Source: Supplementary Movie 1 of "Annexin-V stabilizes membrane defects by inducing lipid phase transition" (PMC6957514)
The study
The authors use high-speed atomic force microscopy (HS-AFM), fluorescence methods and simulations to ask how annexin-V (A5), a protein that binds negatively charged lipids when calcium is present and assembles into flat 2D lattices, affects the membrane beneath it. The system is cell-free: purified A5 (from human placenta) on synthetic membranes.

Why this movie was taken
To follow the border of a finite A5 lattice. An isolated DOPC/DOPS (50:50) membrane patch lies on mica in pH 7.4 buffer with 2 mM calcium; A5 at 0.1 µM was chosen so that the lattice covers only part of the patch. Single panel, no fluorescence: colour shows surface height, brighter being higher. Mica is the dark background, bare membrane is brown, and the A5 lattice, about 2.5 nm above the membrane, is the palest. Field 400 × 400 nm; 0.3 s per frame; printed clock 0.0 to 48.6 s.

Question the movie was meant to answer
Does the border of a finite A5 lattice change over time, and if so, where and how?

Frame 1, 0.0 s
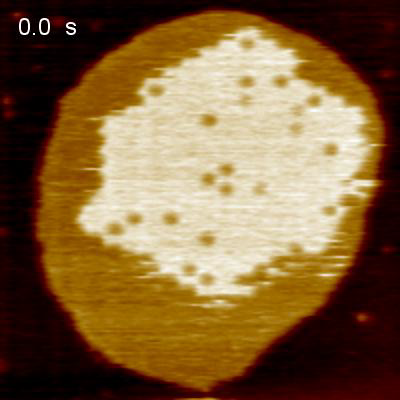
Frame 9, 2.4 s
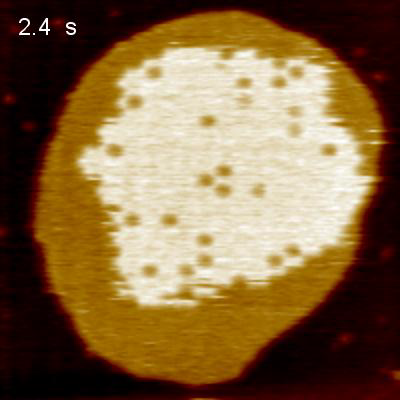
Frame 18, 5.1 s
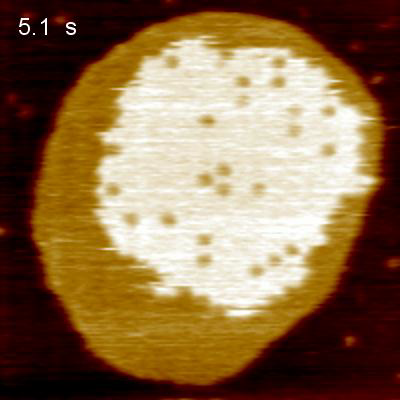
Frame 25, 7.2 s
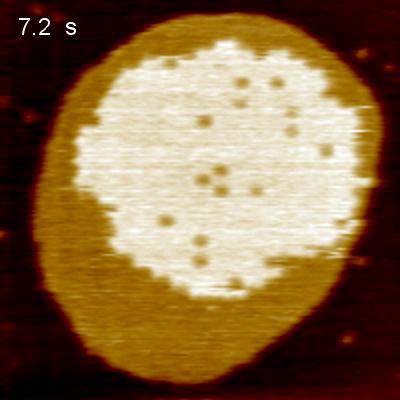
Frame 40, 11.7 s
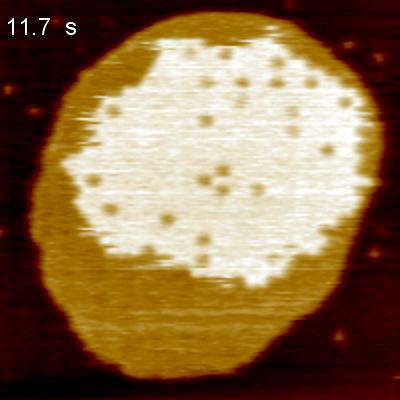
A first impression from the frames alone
Lattice area is held nearly constant although the outline is continually rebuilt, as if a feedback or a conserved pool sets coverage. Frames: flanks move by 20-45 nm, and my earlier measurements gave about 4% area gain and 4% loss per frame but only about 2% SD in total area. Inference: independent attachment and detachment in multi-trimer chunks should accumulate a larger drift over 162 frames, so gain and loss seem coupled across the patch. One explanation is a conserved pool of mobile A5 on the isolated membrane: dissolution on one flank raises the local A5 gas and feeds growth elsewhere. Another is a finite phosphatidylserine supply that the lattice sequesters; coverage a little over half on a 50% DOPS patch is suggestive but may be coincidence. Exchange with a solution at fixed concentration alone would not obviously stabilise partial coverage. Some per-frame change is scan jitter, which would weaken the argument.

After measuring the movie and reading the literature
Protein lattice edges partly offset each other
In one annexin-V lattice on one isolated membrane patch, growth on some sides is partly offset by loss on others, so total area wanders less than independent edges would allow, clearly in the first 29 s and only weakly in the last 14 s; why is untested.

Annexin-V lattices grow and dissolve at their borders. Do separate flanks of one lattice compensate each other? The decisive tests of cause (washing out protein, other patch sizes or lipid mixtures, mobile protein density) cannot be run on these files, and no clean second example exists. The claim below therefore covers one lattice.

The outline exchanges about 4.2% of its area per 0.3 s frame in each direction, against 0.65% for the patch rim imaged by the same tip. Total area still has an SD of only 2.4%, and its wandering levels off after 3-4 s. It is not constant: the lattice gains about 4% while the patch shrinks 3.4%, so coverage rises from 54 to 58%.

Because small variation proves little, I compared the variance of the total with the sum over angular sectors. The ratio is 0.81 at 0.3 s and about 0.3 at 6-12 s. In frames 1-97 none of 4000 time-shifted surrogates was as low as the observed 0.33, whatever the threshold or sectors. Frames 118-163 are weak (0.61, p=0.04; p=0.085 at one threshold), and there the patch contour, which should show nothing, also dips to 0.52. So one of two segments is convincing. Gain and loss are not balanced frame by frame (correlation -0.12).

In a toy lattice gas with matched churn, an unlimited supply gives a ratio near 1 and SD 4.7%, with none of 40 runs as steady as the movie; shared pools of 55-400 trimers give 0.19-0.65 and 1.3-2.7%. Unlimited supply can still reach 0.61 in 17.5% of runs. The slow variance suggests about 55 trimers, denser than the published critical value. I infer, at about 0.4, mass balance with a limited pool of membrane-bound protein.

Against that, compensation appears first between nearby regions and reaches the far side only by 12 s, though single trimers should cross the patch in tens of milliseconds. Local recapture or edge migration is the main rival, and may act together with a pool. Bare-membrane height does not clearly track lattice area (p=0.06). Lipid limitation and tip-driven redistribution are untested.

Other movies do not settle it. Movie 7's lattice hole gives 0.50-0.55, but without registration, so I do not count it. Movie 6 drifts upward with added protein. Movie 5 lattices dissolve when new membrane surrounds them, which dilution would predict, though the authors discuss lipid mixing.

The paper reports equilibrium, near-balanced rates and opposite flank trends. I found no test of coupling in its text, Fig. 2 or Supplementary Information. The physics is standard; the annexin case appears new in what I could search.

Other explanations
1. Local recapture or migration along the edge: about 0.3. For: negative covariance is nearest first and spreads. Against: pure edge transfer keeps area exactly fixed (SD 0 in 6 of 6 runs), while area fluctuates and drifts; Fourier mode 0 stays below modes 1 and 2 at 6 s (0.28 vs 1.08 and 1.62). A mixture with a pool is not excluded.
2. Independent exchange with an unlimited solution, low ratio by chance: about 0.12. For: second segment weak. Against: 0 of 4000 surrogates in frames 1-97; low SD absent in 40 of 40 matched runs.
3. Limited phosphatidylserine: about 0.1. Same negative feedback, not separable here. Coverage rises 4 points, so it is not pinned near 50%.
4. Scan, tip or threshold artefact: about 0.08. Tip blur and threshold drift enlarge all sides and raise the ratio; main-movie jitter was registered. But the patch contour's 0.52 in frames 118-163 shows the test can dip without lattice biology. Tip-driven removal and redeposition is untested.
5. Rim of the patch blocking growth: cannot alone make separated sectors anticorrelate (inference).

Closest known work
Nearest opened: PMC6957514 (source): same movie, equilibrium border, opposite flank trends; what is left as new is the test that flanks compensate, and the toy-model pool estimate.
PMC6255864 (opened, passages): mobile A5 trimers on membrane with lattice, D 0.8 um2/s, critical density ~500 per um2; measures density under the tip; no lattice-area regulation in the passages read.
PMC9778525 (opened, passages): HS-AFM of annexin V crystals and N-terminus; no border or area kinetics returned.
PMC9940850 and PMC8316449 (abstracts only, not opened): finite-size condensation in simulation; size conservation by surfactant clients, a different mechanism.
Stabilisation by a finite pool is standard statistical physics (established knowledge). Search was limited to open-access titles and abstracts.

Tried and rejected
Small total SD as proof: insufficient (24% of unlimited-source runs at 2.8% churn had SD <=2.4%). Frame gain-loss correlation: -0.12, no balance. Coverage pinned near 50% by DOPS: it rises 53.7 to 57.8%. Movie 7 as a repeat: withdrawn, not registered; also its hole has no wide bare membrane to hold a pool, so even a real effect there would not favour the pool. Movie 5 membrane fraction from my threshold is unreliable late in the movie (0.66 then 0.18, display contrast), so only the lattice loss and Fig. 7b are used. Bare-membrane height as a gauge of mobile A5: inconclusive. First registration script failed. The simulation has a simplified grid, chosen rates and no imaging noise: order of magnitude only.

